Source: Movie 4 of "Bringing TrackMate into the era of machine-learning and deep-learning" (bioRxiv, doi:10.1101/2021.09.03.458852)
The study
The authors present a new version of TrackMate, a Fiji plugin for tracking objects in microscopy images. It adds machine-learning and deep-learning segmentation tools and stores object outlines in 2D. They try it on many kinds of images, from bacteria to migrating cells.

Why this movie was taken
It is an example using a custom Weka pixel classifier, trained to segment focal adhesions and loaded into TrackMate. Endothelial cells expressing paxillin-GFP (which marks focal adhesions) were filmed live on a spinning-disk confocal microscope; no treatment is mentioned. Three panels show the same field. Left: paxillin-GFP, in white. Middle: outlines of the detected focal adhesions, coloured by lifetime (red long-lived, blue short-lived). Right: tracks over the image; colours there only indicate track identity. The printed clock runs from 0 to 480 min over 241 frames, so about 2 min per frame if evenly spaced. Scale bar 25 µm.

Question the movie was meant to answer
Can individual focal adhesions be segmented and followed over time in these cells, and how do their positions, shapes and lifetimes compare across the field?

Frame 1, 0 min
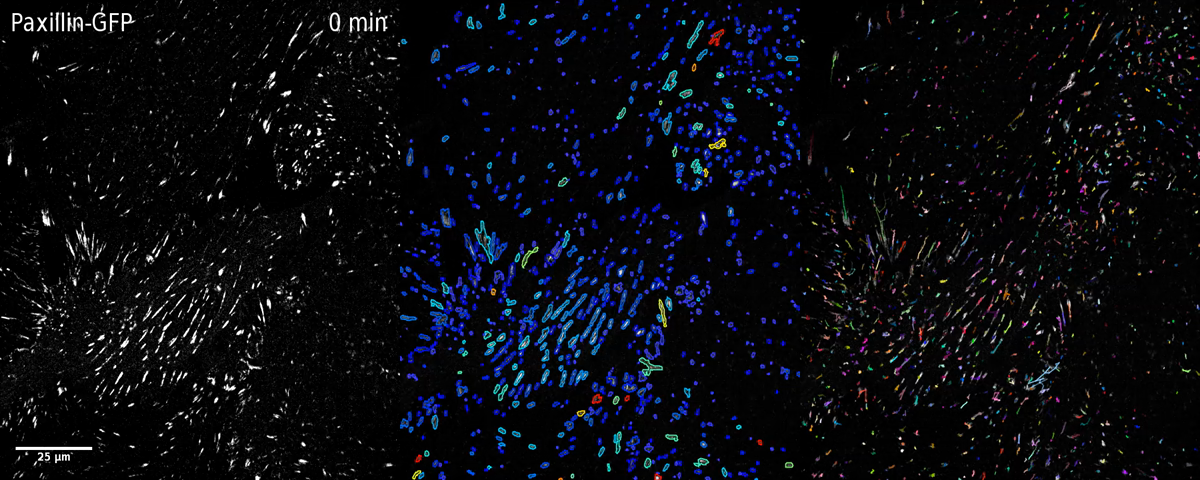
Endothelial cells grip the matrix beneath them through focal adhesions, plaques in which integrins bind matrix outside the cell and, through adaptors such as talin and vinculin, actin inside. Paxillin is a scaffold in these plaques, so paxillin-GFP shows where they sit. Cell borders and actin are unlabelled, but faint diffuse paxillin also outlines the brighter cell bodies, leaving truly empty ground dark. In other migrating cells, small nascent adhesions form under protrusions; most dissolve within minutes, while some elongate as actomyosin pulls actin past them, lasting about 55 min in one cell line [PMC3726642]. The movie will test whether each plaque can be followed through this cycle.

At the start, the cells are already well attached. One well-spread cell, below the centre of the field, carries dozens of elongated plaques lying nearly parallel, probably at the ends of stress fibres sharing one pulling axis. Beside it, longer plaques fan out, suggesting a spread edge under radial tension. Another group near the top right is smaller and arranged roughly in a ring, perhaps a separate cell's footprint.

Lifetime coding, presumably computed from whole tracks, marks most adhesions as short-lived. The elongated plaques tend to outlast the dots, yet some of the longest-lived are compact, so size alone does not predict persistence. Plaques present now formed before filming, so their true ages are underestimated.

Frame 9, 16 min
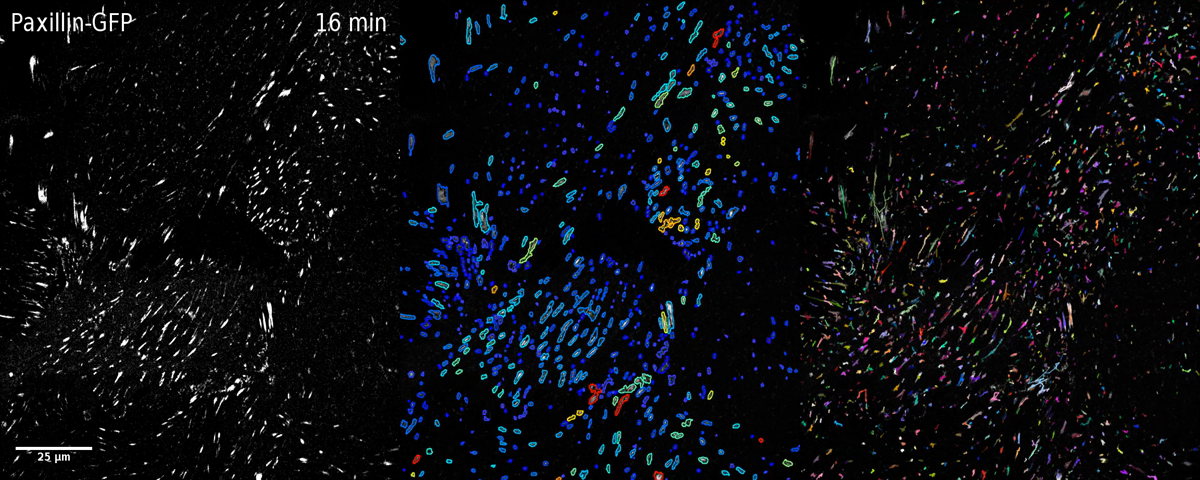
The group near the top right is behaving like the front of a migrating cell, advancing on newly built adhesions. Its lower border moves well over 10 µm toward the spread cell. One adhesion appears near that border by 6 min and stays put as the front passes; a further cluster forms ahead of it by about 10 min and enlarges. So the cell gains ground by assembling new anchors, probably under actin-driven protrusion, rather than by dragging old ones forward. The lifetime code marks several of these as among the longest-lived, so they probably mature under tension. The earlier "ring" is better read as this moving front.

Across the gap, the spread cell loses adhesions along its facing margin, suggesting local retraction, while most of its parallel array remains. Two large plaques in the left fan shift several micrometres away from it while a nearby plaque stays still, ruling out field drift. They may be sliding under tension or adding paxillin at one end while losing it at the other.

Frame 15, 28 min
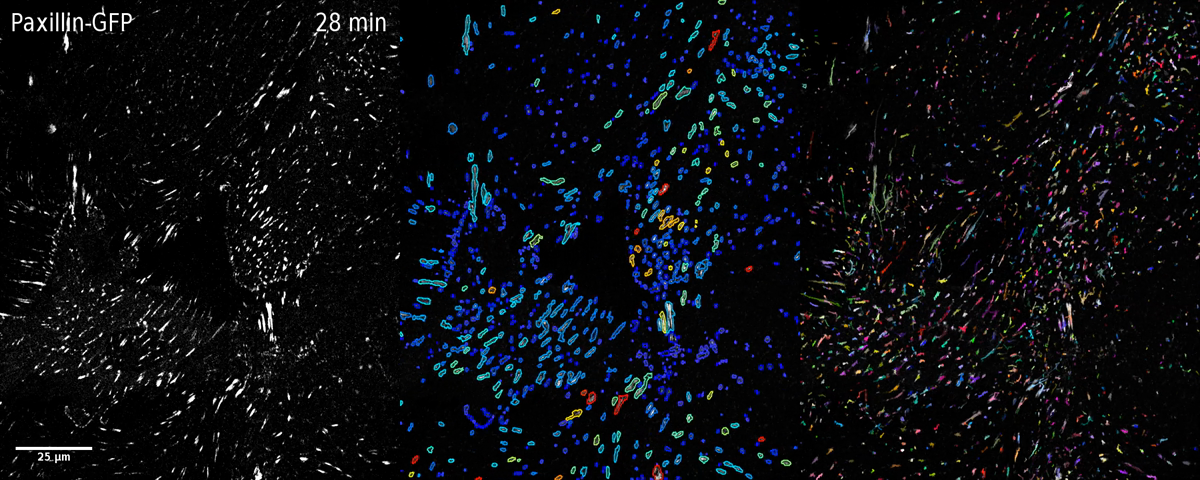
The advancing cell keeps moving into the gap, its lower border gaining roughly another 10 µm. Around 22 min its rim is an arc of tiny adhesions, as expected if actin protrusion seeds contacts at the edge. Most are coded short-lived, but several that appear along its left flank from about 24 min are among the longest-lived, and that flank then holds nearly still. Earlier anchors remain behind the front, supporting advance by adding contacts. Perhaps stable adhesions form where protrusion stalls and tension builds.

The spread cell gives up more of its facing margin, and this is not only a local loss. A dark oval in its diffuse paxillin, probably the nucleus, shifts roughly 10 µm away from the gap, so the cell body is starting to move off while many plaques of the parallel array still hold. The tall plaque in the left fan has lengthened and shifted farther outward, which fits growth at its outer end.

Arcs of short-lived dots also arise beside that fan and below the spread cell. Beside the fan, diffuse paxillin fills the ground behind the arc, so the spread cell is probably protruding there, roughly at right angles to its retreat. The ring below it could instead be a podosome rosette, which endothelial cells can form [PMC5765046].

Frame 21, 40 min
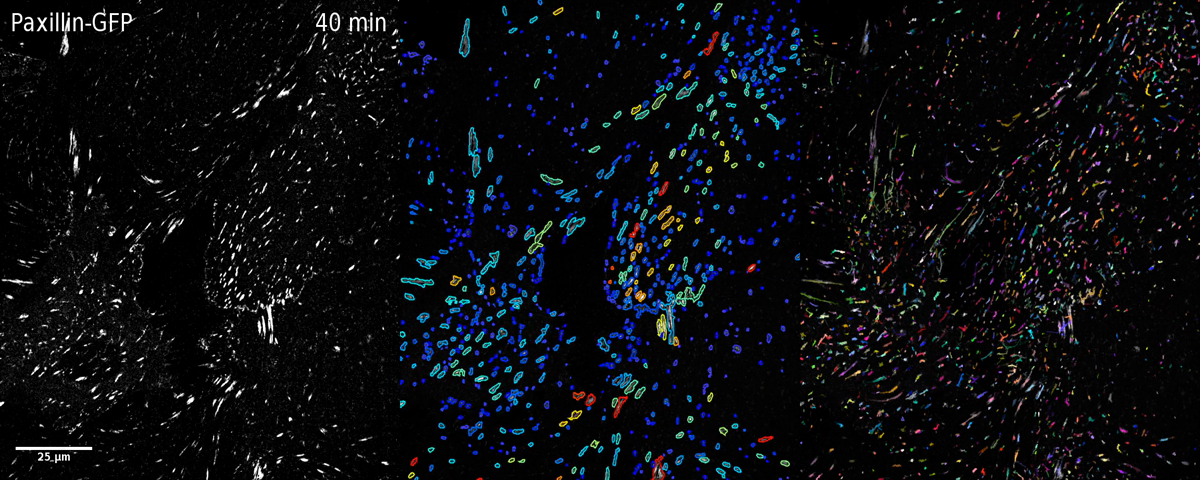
The spread cell moves its whole body away from the gap. Its probable nucleus, the dark oval in the diffuse paxillin, shifts about 15 µm in 12 min, and the gap-side margin withdraws by a similar distance. The parallel array loses its gap-side rows first and then rows further in, while many remaining plaques shorten. The cell therefore appears to be leaving its old anchors behind, probably because contraction outpaces anchorage there while adhesions disassemble, although paxillin alone cannot show which comes first.

The neighbouring cell instead consolidates. Its lower border advances only a few micrometres and stalls beside the bright paired plaques, while its left flank creeps into the gap. Behind these edges, long-lived adhesions persist and several elongate, supporting the idea that anchors mature where protrusion slows. From about 34 min, an arc of short-lived dots also edges into the gap from the fan side.

The arc below the spread cell disperses, favouring a transient structure. The tall fan plaque shifts about 10 µm farther, losing its inner end. Because the spread cell's diffuse lobe occupies the ground behind it, the plaque may belong to another cell's rear retracting ahead of that lobe.

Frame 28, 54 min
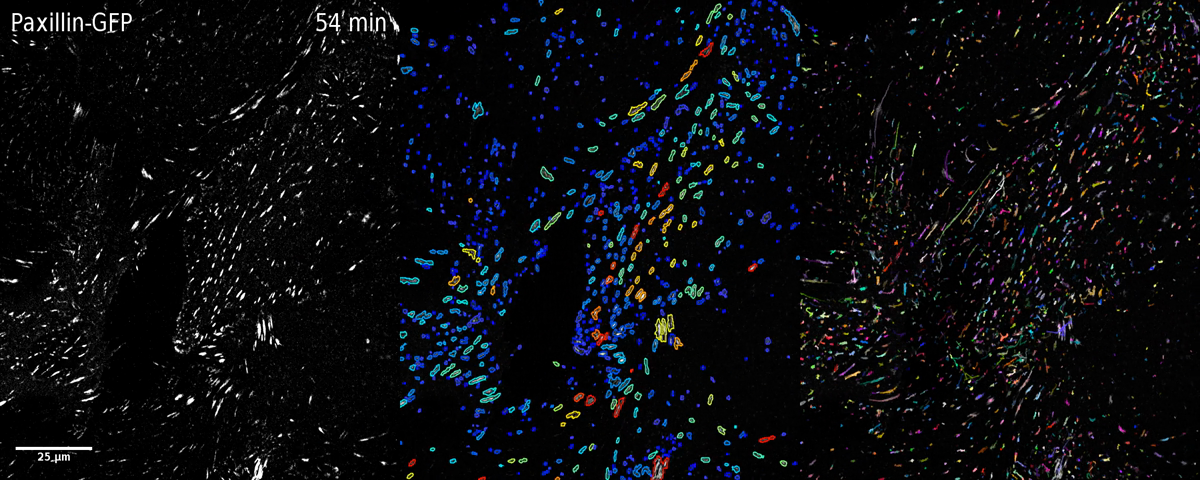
The gap shifts and lengthens rather than closing, from about 40 to over 60 µm: one cell builds into it while the other gives ground faster. The advancing cell's left flank resumes its advance, gaining up to 10 µm. At its lower corner, an adhesion that appears by 48 min becomes very long-lived, and by 52 min a rim of dots lies beyond it. Again, an anchor stays put while protrusion probably seeds new contacts ahead.

The spread cell's facing margin withdraws roughly another 20 µm, following its body. After about 44 min it also pushes a lobe of diffuse paxillin 10-15 µm along the fan side, so it is redirecting its protrusion as well as retracting. The tall fan plaque ahead of this lobe shrinks to a remnant farther out and another beyond it vanishes, strengthening the reading of another cell's retracting rear.

Along the advancing cell's upper-left margin, a loose cluster of short-lived dots travels about 25 µm between 48 and 52 min, then scatters. That speed suggests successive assembly and disassembly rather than sliding plaques. Actin waves can carry paxillin in other cells, but they move at only about 1.6 µm/min [PMC3206032], so a ruffle sweeping along the margin is also possible.

In the bright pair, the taller detected object ends by 48 min although paxillin persists there, so splitting outlines may shorten some measured lifetimes.

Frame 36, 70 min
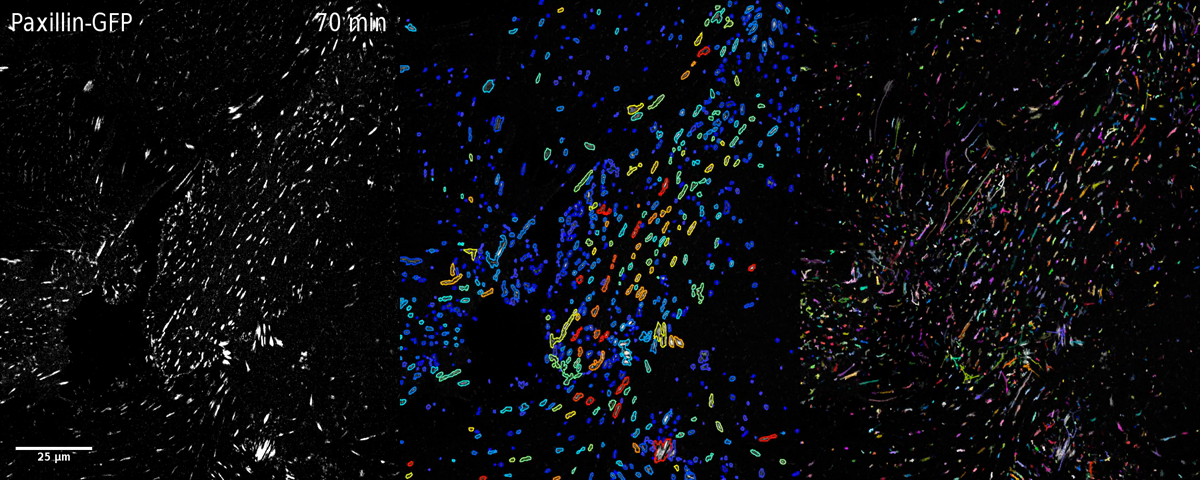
The gap stops growing at about 64 min and is then pinched from both sides. The advancing cell's left flank gains about 10 µm behind a rim of short-lived contacts, while the longest-lived anchors stay in place behind it, again consistent with protrusion over fixed anchors. Opposite, from about 66 min, a rounded lobe edged with short-lived dots bulges into the gap's upper part. At 70 min an empty slit still separates it from the advancing flank, so the lobe belongs to the opposite side, either the spread cell or a neighbour. Lower on that side, adhesions keep disappearing and the margin withdraws about 10 µm more, so protrusion and retreat coexist along one edge. Below the slit, the open hole is still nearly 30 µm across.

An elongated plaque at the upper edge shifts about 15 µm away from the gap at roughly 1 µm/min, suggesting sliding under tension or treadmilling. By 68 min faint paxillin joins it to another plaque in a straight line, perhaps a taut edge or retraction fibre.

At 64 min the bright pair's outline briefly engulfs neighbouring contacts, so elongated outlines at the advancing corner may also be merged adhesions.

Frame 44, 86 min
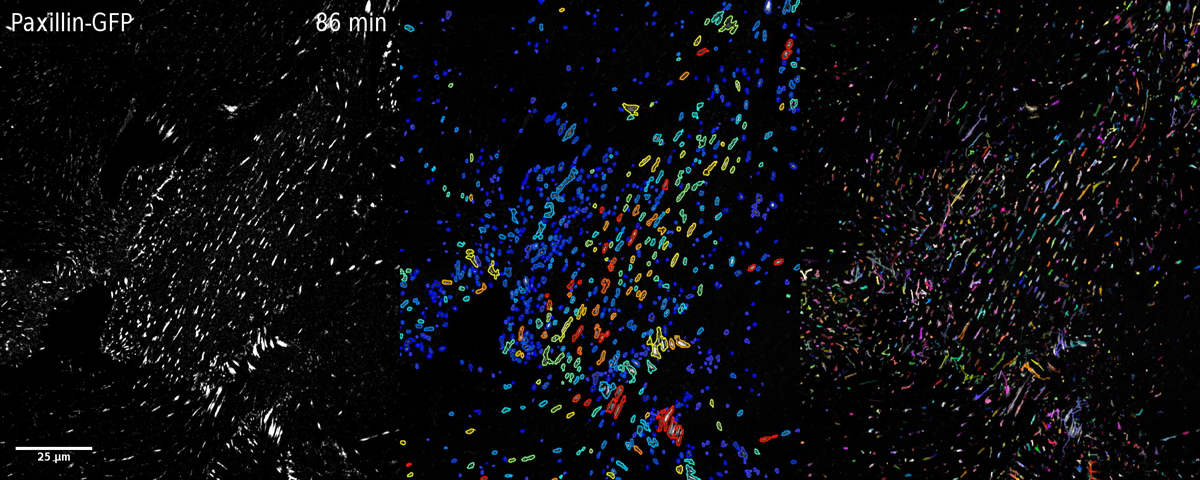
The gap's upper arm closes, and a new opening forms just beyond it. Between 70 and 76 min, short-lived contacts bridge the arm where the opposite side's lobe meets the advancing flank, so both sides contribute. Over the same minutes the neighbour beyond the taut line lets go: diffuse paxillin clears from that ground by about 76 min, leaving the new opening. By 78 min short-lived contacts form a curved front at its edge. The advancing cell has probably spread across, although some of these dots may still belong to the lobe.

The upper front then slows, while the lower corner gains roughly 10-15 µm into the remaining hole. Long-lived adhesions behind both stay largely in place, so the cell is still advancing over fixed anchors. Adhesions thin out near the top right, perhaps as its rear disassembles.

Below, the bright, long-lived cluster shifts about 8 µm toward the advancing cell, consistent with sliding or treadmilling under tension. Here persistence does not mean immobility.

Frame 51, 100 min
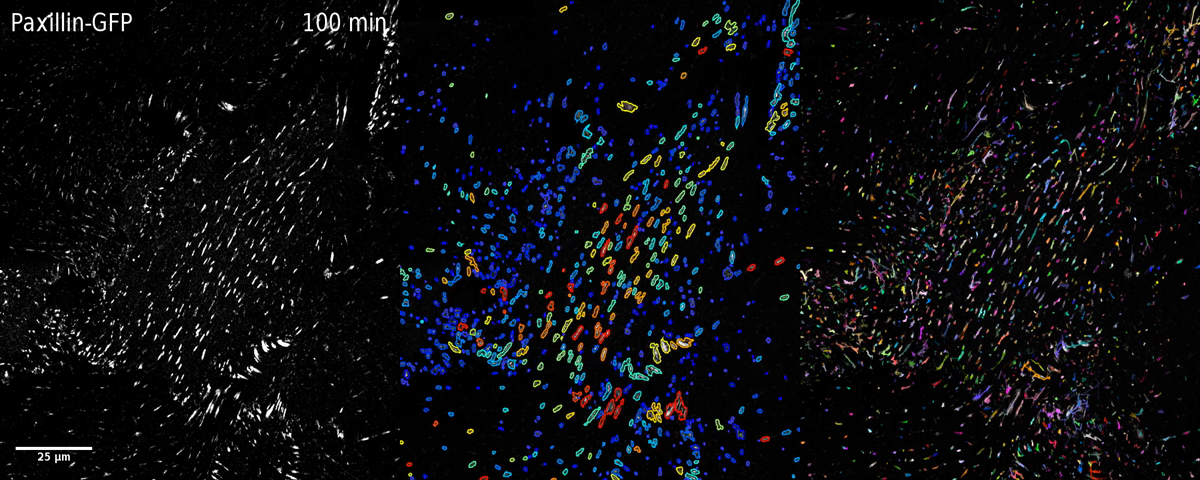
The two sides nearly seal the gap, working from its ends inward. Short-lived contacts fill the opening beyond the upper arm by about 96 min. The lower hole only narrows at first, from roughly 20 to 15 µm, then closes faster after 92 min. By 98 min small contacts bridge its lower end, leaving a remnant about 10 µm across by 100 min. New dots on both sides suggest that both cells protrude, though without a border marker overlap is possible.

Where the sides meet, an adhesion that appears by 92 min is among the longest-lived, and a few others follow. This supports anchors maturing where protrusion stalls, perhaps as the cells start pulling against each other. The crowded nascent contacts along the upper flank thin out once that opening fills, probably as protrusion there subsides.

The lower bright cluster shifts about 5 µm farther inward while shrinking and splitting, suggesting disassembly. Near the top right, a column of adhesions extends by about 10 µm, so simple rear disassembly no longer fits; another cell may be moving in.

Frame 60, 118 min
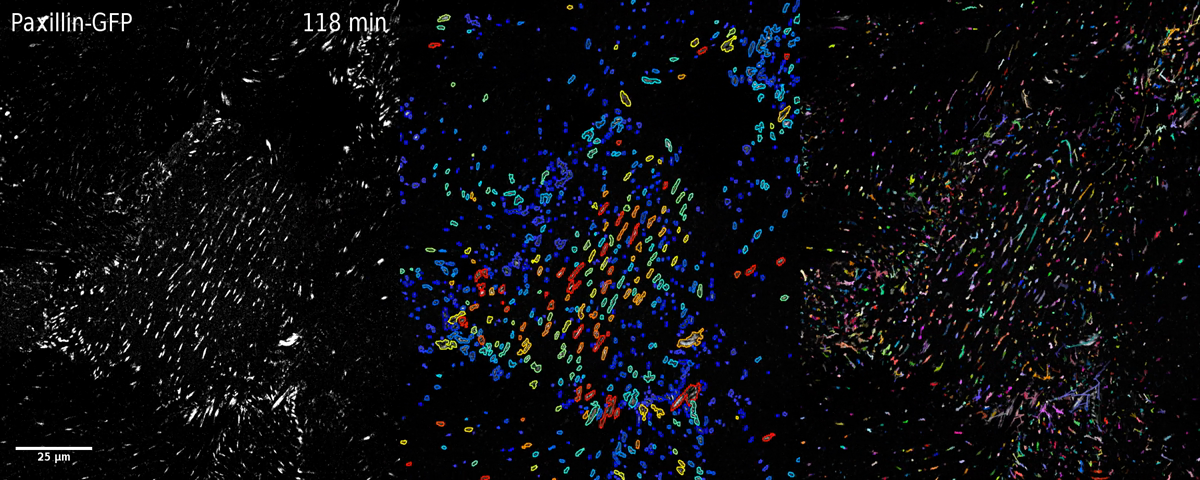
The advancing cell now pulls in its trailing end, opposite the side that closed the gap, and carries its body forward. At the array's upper-right tip, paired elongated plaques shift inward by about 10 µm over 8 min, then are lost by 112 min as the margin snaps back, about 25 µm in all. The slow-then-fast course suggests tension sliding the last rear anchors until they release or disassemble. Meanwhile a dark oval in its diffuse paxillin, probably the nucleus, moves roughly 15-20 µm away from that end, while the long-lived anchors in the cell's core stay put. The body is therefore travelling over stationary grips.

Beside the vacated area, the top-right column broadens by 10-15 µm toward it from 112 min in a burst of short-lived contacts, probably a neighbour protruding. The rear-disassembly and incoming-cell readings can therefore both hold.

Where the gap was, the remnant fills and long-lived adhesions persist near the meeting line. A dense band of short-lived dots flares along the upper-left flank around 116 min, probably renewed protrusion. An isolated bright plaque beyond this flank stays in place but swings from nearly horizontal to steep, perhaps because the pull on it has changed direction.

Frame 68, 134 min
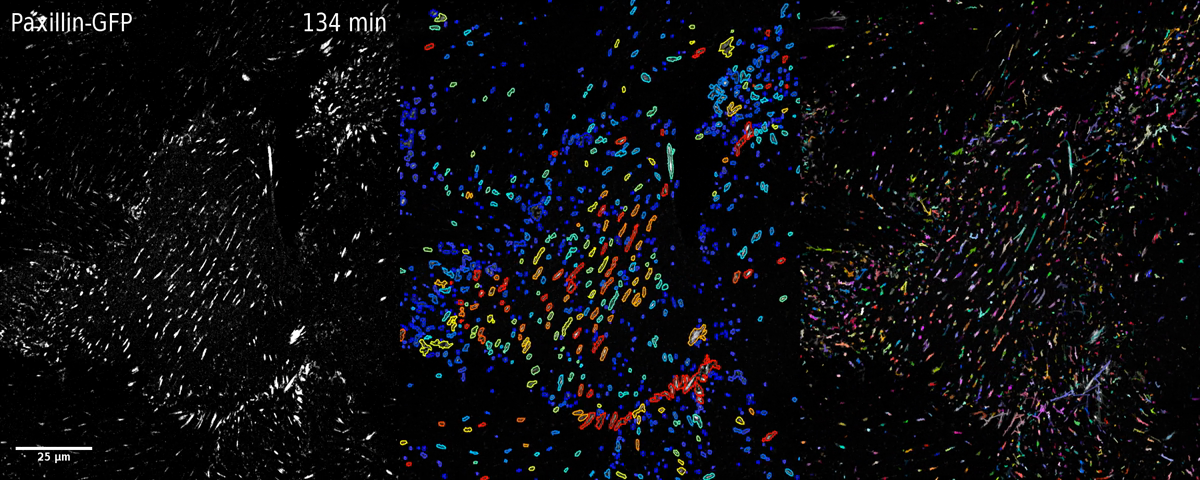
The advancing cell's trailing side probably shifts its load onto one corner anchor. Several elongated plaques along that side are lost by 124 min, just as the plaque at its upper corner grows abruptly, from about 4 to over 8 µm between 120 and 124 min, then more slowly to about 11 µm. Its outer end stays nearly fixed while its inner end lengthens along the cell margin, as expected if paxillin and its partners are added under tension. By 132 min a faint line continues from it along the margin, probably a taut edge or retraction fibre.

Across the vacated space, the top-right group advances roughly 10 µm, strengthening the incoming-neighbour reading. A long-lived adhesion appears at its lower border around 124 min and lengthens while others form beside it.

Along the lower meeting line, long-lived adhesions consolidate into a curved row, though outlines may merge there. The upper-left flare instead thins out, so that protrusion was probably transient.

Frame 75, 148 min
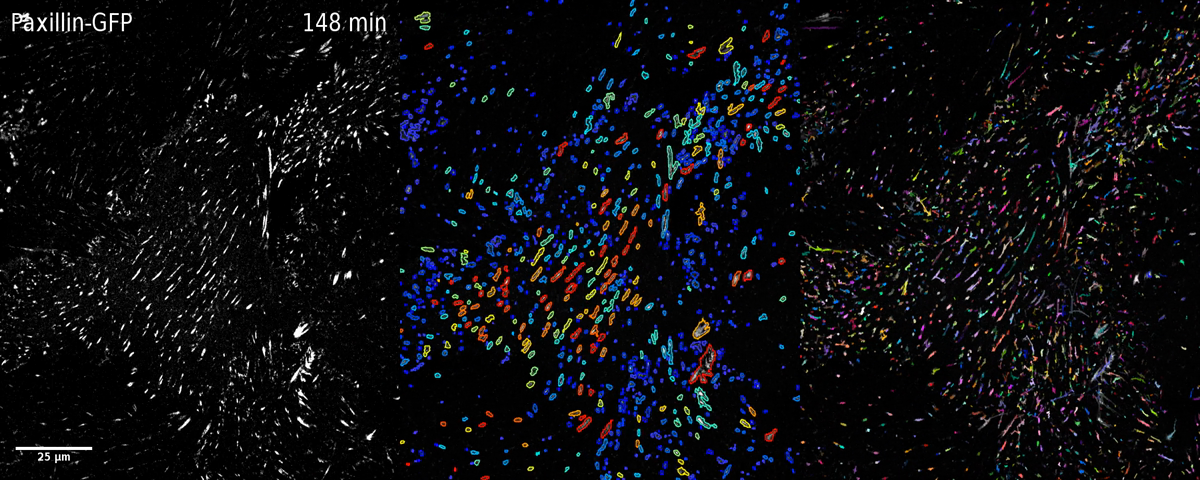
The advancing cell's lower boundary is being remodelled rather than locked in. The curved row of adhesions I described as consolidating breaks up from about 136 min, and most of it is gone by 148 min. Only its outer corner cluster remains prominent, now drawn out more steeply. Short-lived contacts spread roughly 15 µm inward across that line. Probably the advancing cell lets go there while its neighbour pushes beneath or into the vacated zone, though paxillin cannot assign the dots to either cell. The parallel long-lived adhesions in the core stay put, so the loss is local.

On the trailing side, the top-right neighbour gains another 10 µm or so and reaches the corner plaque by about 144 min. A long-lived adhesion appears there within minutes, perhaps as contact slows protrusion. Below the plaque, new elongated adhesions line up along the faint strand from about 140 min, suggesting that the taut margin gains extra anchors and spreads the corner's load.

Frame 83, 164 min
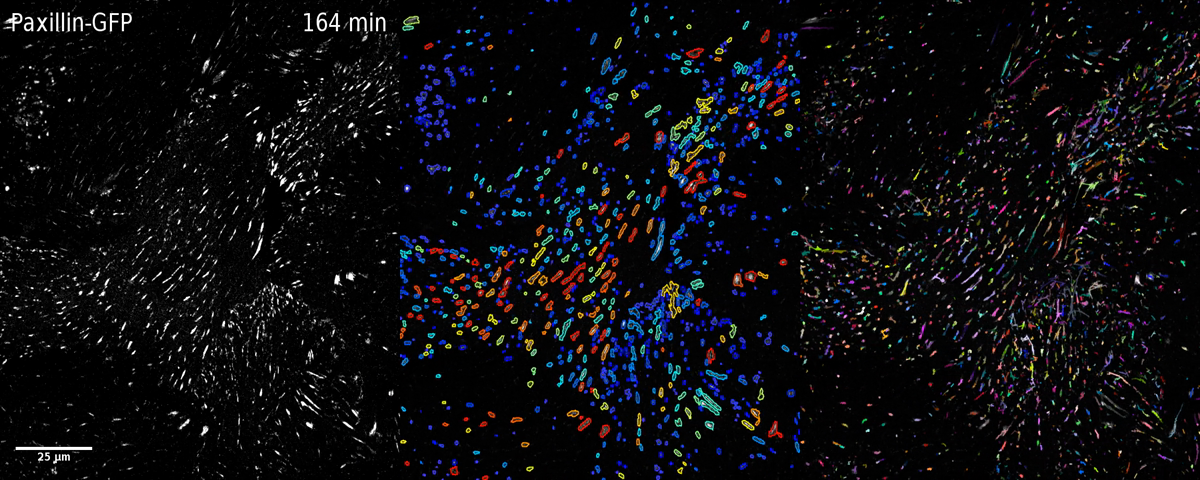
The neighbour below now pushes a coherent protrusion toward the advancing cell. Its short-lived contacts organise into a fan with an arched rim, which advances roughly 15-20 µm, while longer plaques radiate along its outer side. This supports the neighbour as the source of the dots I could not assign at 148 min. From about 154 min, a longer-lived patch appears at the fan's tip, though its outline probably merges several adhesions.

The bright corner cluster, prominent since the start, shrinks progressively and is essentially gone by 164 min. Even long-lived anchors can thus disassemble within about 16 min, perhaps as that margin is remodelled or unloaded.

On the trailing side, the tall corner plaque is lost by 162 min. The plaque below it instead brightens, lengthens to about 13 µm and shifts some 5 µm inward, as expected if it inherits the load. Long-lived adhesions cluster at the upper neighbour's facing tip, while the core array largely persists.

